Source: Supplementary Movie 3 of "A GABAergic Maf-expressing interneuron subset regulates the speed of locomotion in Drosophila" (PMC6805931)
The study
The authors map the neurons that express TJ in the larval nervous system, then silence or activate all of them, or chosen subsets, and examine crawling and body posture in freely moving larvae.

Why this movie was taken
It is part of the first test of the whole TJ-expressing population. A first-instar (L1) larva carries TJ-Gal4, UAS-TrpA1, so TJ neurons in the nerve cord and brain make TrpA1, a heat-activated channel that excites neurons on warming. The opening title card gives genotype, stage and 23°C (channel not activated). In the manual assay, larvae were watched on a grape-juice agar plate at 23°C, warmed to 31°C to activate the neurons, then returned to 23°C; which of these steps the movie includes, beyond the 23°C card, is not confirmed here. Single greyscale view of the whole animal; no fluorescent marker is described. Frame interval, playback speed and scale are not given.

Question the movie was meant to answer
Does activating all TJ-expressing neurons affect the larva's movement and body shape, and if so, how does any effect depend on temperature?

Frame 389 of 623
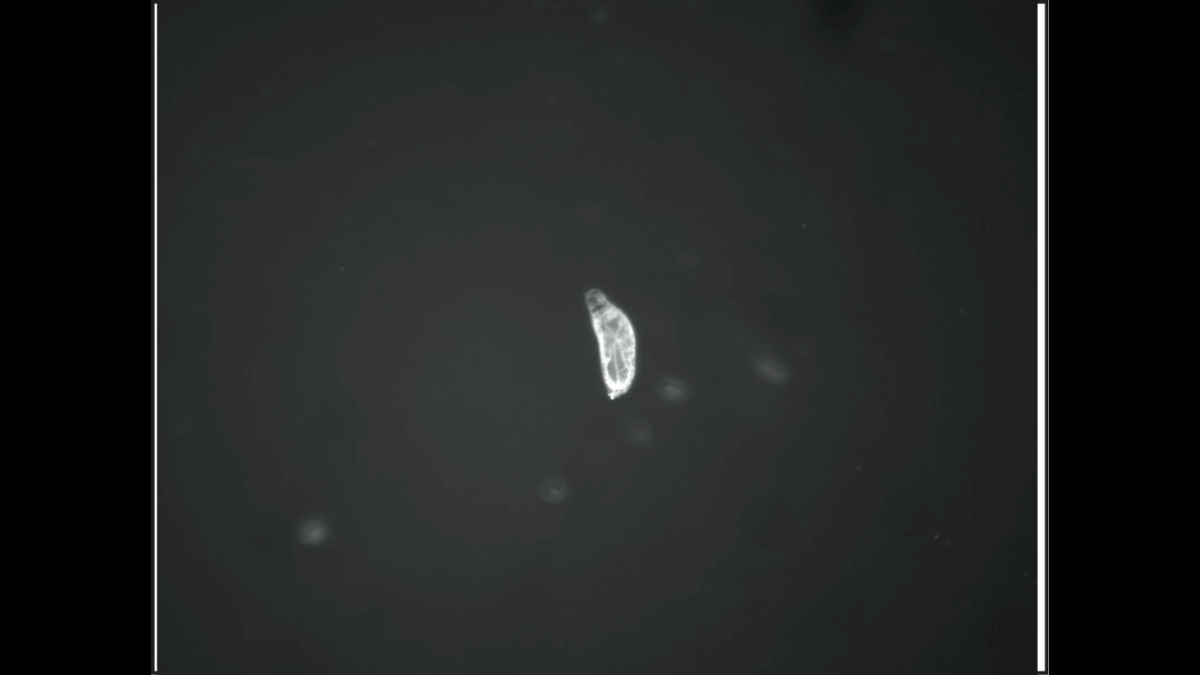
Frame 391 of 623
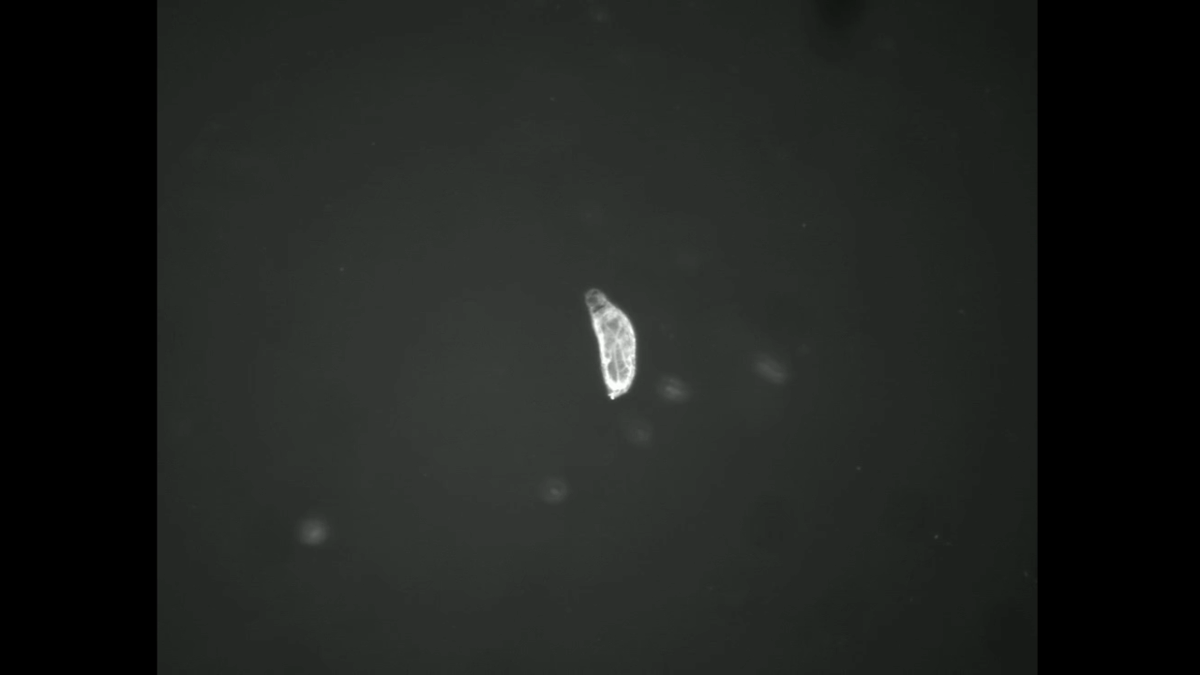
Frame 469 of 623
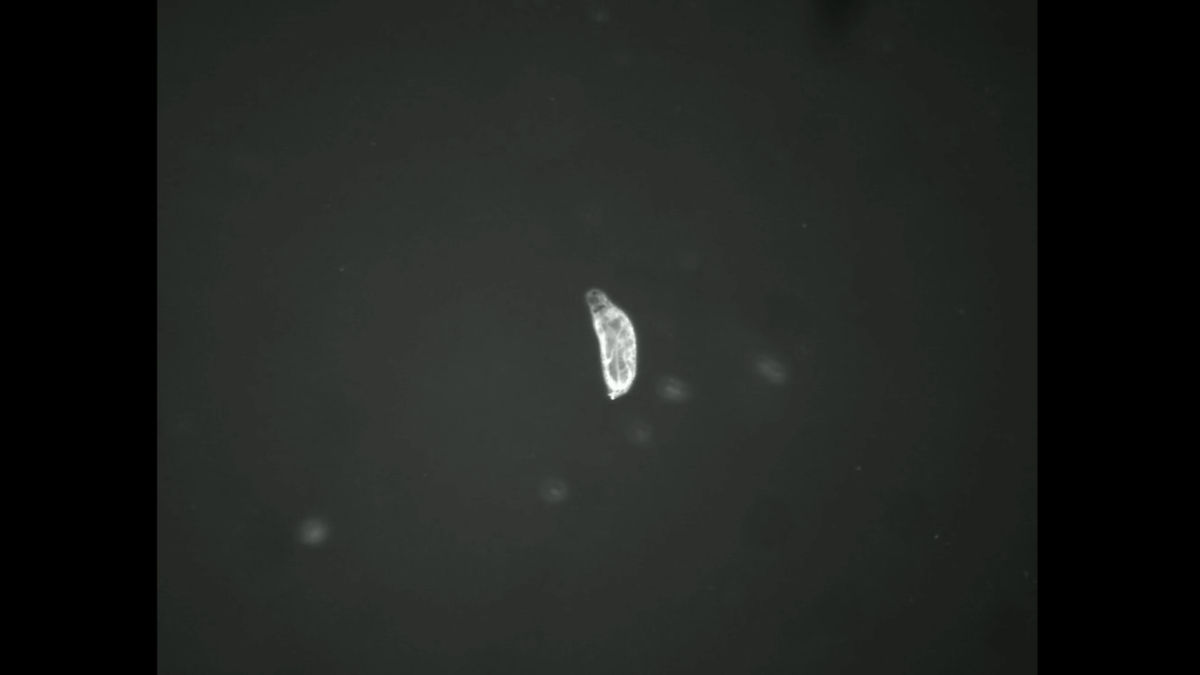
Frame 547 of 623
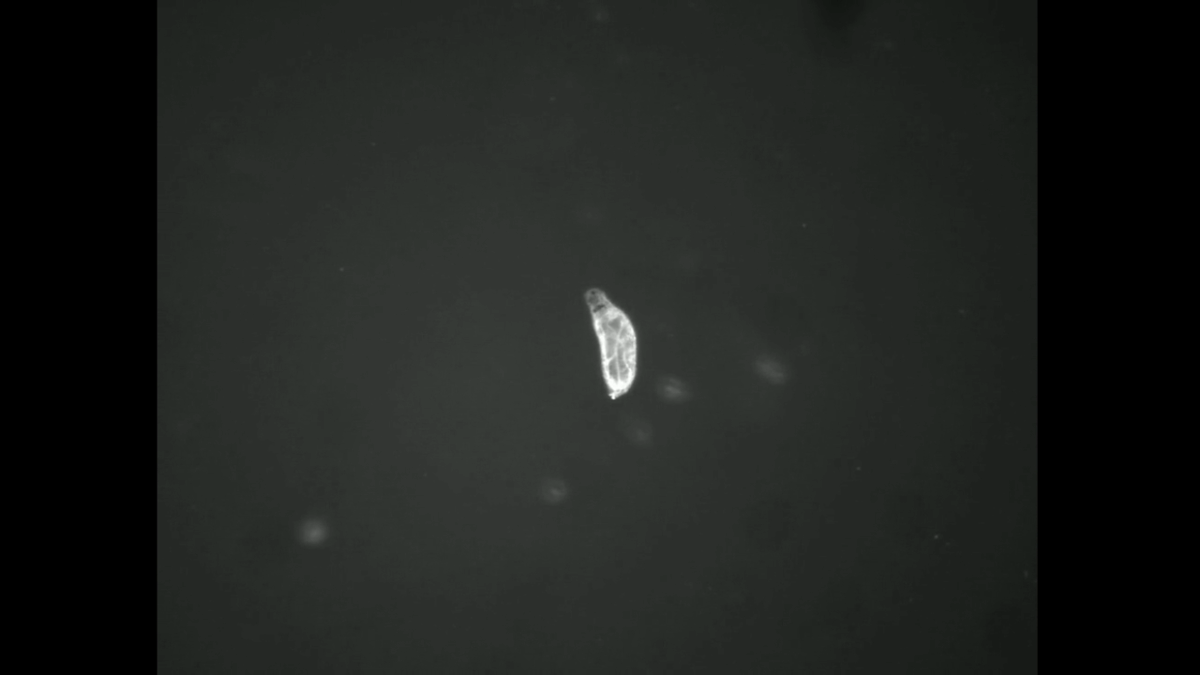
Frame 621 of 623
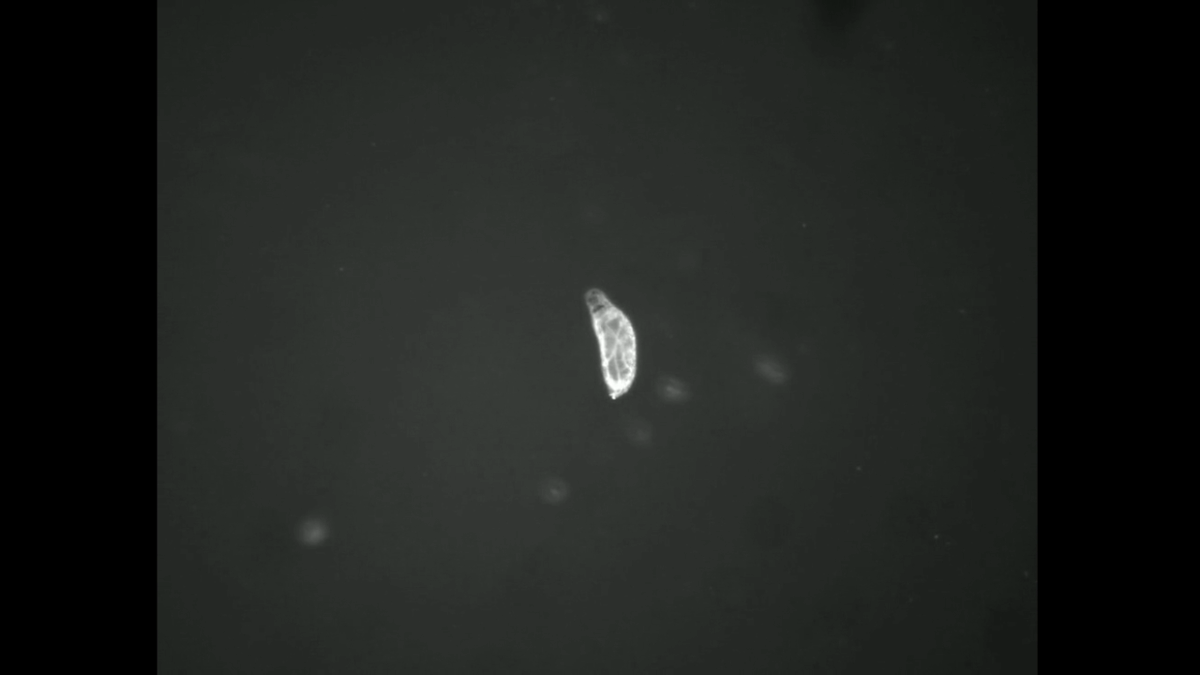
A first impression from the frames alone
Crawling, head sweeping and re-extension all stop in the warmed larva, which holds one compact posture. Seen: the 31°C larva stays in one place and one shape to the end of the clip, about 230 frames, or roughly eleven 23°C strides if playback speed is equal. At 23°C the larva strode forward about every 20 frames and re-extended each time. Head casting and front-end reaching are missing as well as propulsion, so the block reaches exploratory movements that do not need a whole-body wave. Established: heat opens TrpA1 and depolarises the cells carrying it. Inference: steady TJ-neuron drive holds motor output on, or jams the alternation of contraction and relaxation, across most segments. This is the direct answer to the movie's question, so it is important but not unexpected.

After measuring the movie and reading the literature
Warmed fly larva freezes, short and stiff
In the one larva filmed, switching on all Traffic Jam neurons with heat goes with no crawling or head-sweeping and one short, fixed posture apart from barely visible twitches, a 'spastic paralysis' that the source paper itself describes, counts and shows.

What these movies cannot test comes first: no clip shows a larva being warmed or cooled, the two temperatures are separate recordings, there is one larva per clip, and nobody recorded muscles. Cause and reversibility therefore rest on the paper's counts.

The behaviour itself is there. At 23°C the larva travels 2.2 body lengths, lengthening and shortening about every 21 frames. At 31°C its centre moves 0.3 pixels over 232 frames, its length varies by 0.5%, and it is 23% shorter and 23% wider. The head stays bent at 20 degrees with an SD of half a degree, against 8 degrees at 23°C. The clip is not a repeated still: 88 frames differ, and the animal creeps and twitches over about one pixel while debris stays nearly put. So 'all stops' is true of crawling, head casts and re-extension, not of every movement.

The other movies mostly fit. The one larva with TrpA1 in nerve-cord TJ neurons only is equally still when warmed. Warmed larvae travel in three of three control or motoneuron-only clips, though the motoneuron clip was tracked in only 43 of 95 frames. Heat alone is not the cause. Activating just glutamatergic TJ neurons holds a third-instar larva roughly in place, yet its head still sweeps, so stopped crawling need not mean a stilled head.

The best reading is rigid, or spastic, paralysis: continuous excitation of nerve-cord TJ neurons holds the body wall contracted and blocks peristalsis. Tonic contraction of most segments is inferred from shape. Three things limit it. Some activated larvae still make waves, up to about 17 in 30 s. The nerve-cord-only larva is only 8% shorter, so strong shortening did not repeat. A purely motoneuron origin is disfavoured but not excluded, since the driver reaches four of six TJ motoneurons and a reviewer objected.

None of this is new. The paper cites this very movie for immobility, tonic contraction of all segments and drastic shortening. Figure 1i counts waves in 49 such larvae, falling to about two per 30 s while warmed controls reach about 35; Figure 1l shows an immobile outline very like this one. Recovery on cooling and normal crawling with brain-only activation are stated. A 2016 TrpA1 screen had already defined 'rigid paralysis' in almost the same words.

The first reader saw correctly and interpreted reasonably. What remains is an unscored detail, head casts per animal, and a footnote on unequal shortening that incomplete recombination, age or different animals could explain.

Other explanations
Heat alone: about 2%. Against: warmed controls crawl in 2 of 2 control clips and in Fig. 1h,i.
Dead, stuck or injured larva: about 3%. For: one larva, no recovery filmed. Against: pixel-scale movement relative to debris, n=49 data and reported recovery.
Frozen or repeated frames: under 1%. Against: 88 distinct frames.
Flaccid 'immobile' state: about 5%. Against: that class is smooth and elongated; this larva is shorter and wider. The VNC-only larva, 8% shorter, fits less clearly.
TJ+ motoneurons alone: about 10%. For: CQ2-LexA covers only 4 of 6 TJ+ motoneurons per hemisegment and a reviewer found the exclusion unconvincing. Against: those larvae keep crawling (movie tracking partial). A joint motoneuron-interneuron contribution is open: TJ+ glutamatergic activation (5 interneurons, 6 motoneurons per hemisegment) nearly abolishes waves in L3 (n=20), yet the head still sweeps in the one larva of Movie 12, so that subset did not reproduce the full freeze there.
Different animal or scale between clips: cannot be excluded for the exact 23%; the posture CV and aspect ratio do not depend on scale, though resting shape may vary between animals.

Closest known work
Nearest: PMC6805931 (source, opened): same movie, genotype, phenotype and interpretation.
PMC4938655 (opened): 2016 TrpA1 screen; four lines show 'rigid paralysis' with immobility, tonic contraction of all segments, shortening and almost no waves. Same phenotype; different driver lines, covering all muscles, all motoneurons or large interneuron sets.
PMC4965782 (opened): activating CLI premotor interneurons elicits muscle contraction; narrower cell set.
PMC8134441 (not opened, abstract): Canon activation relaxes muscles, a different outcome.
Left as new: nothing beyond numbers for head angle and length in one larva.

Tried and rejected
First tracking latched onto debris before frame 121; replaced in a check. Threshold tracking failed in Movie 6 and was partial in Movie 5; background-subtracted retracking worked for both Movie 5 clips and mostly for Movie 6 at 23°C (121/128), but only 43/95 frames, with jumps to 107 px, for Movie 6 at 31°C. A mouthpart rhythm was sought in the head patch: only slow, noisy fluctuation. Checked title-card blend, duplicate frames and debris drift.

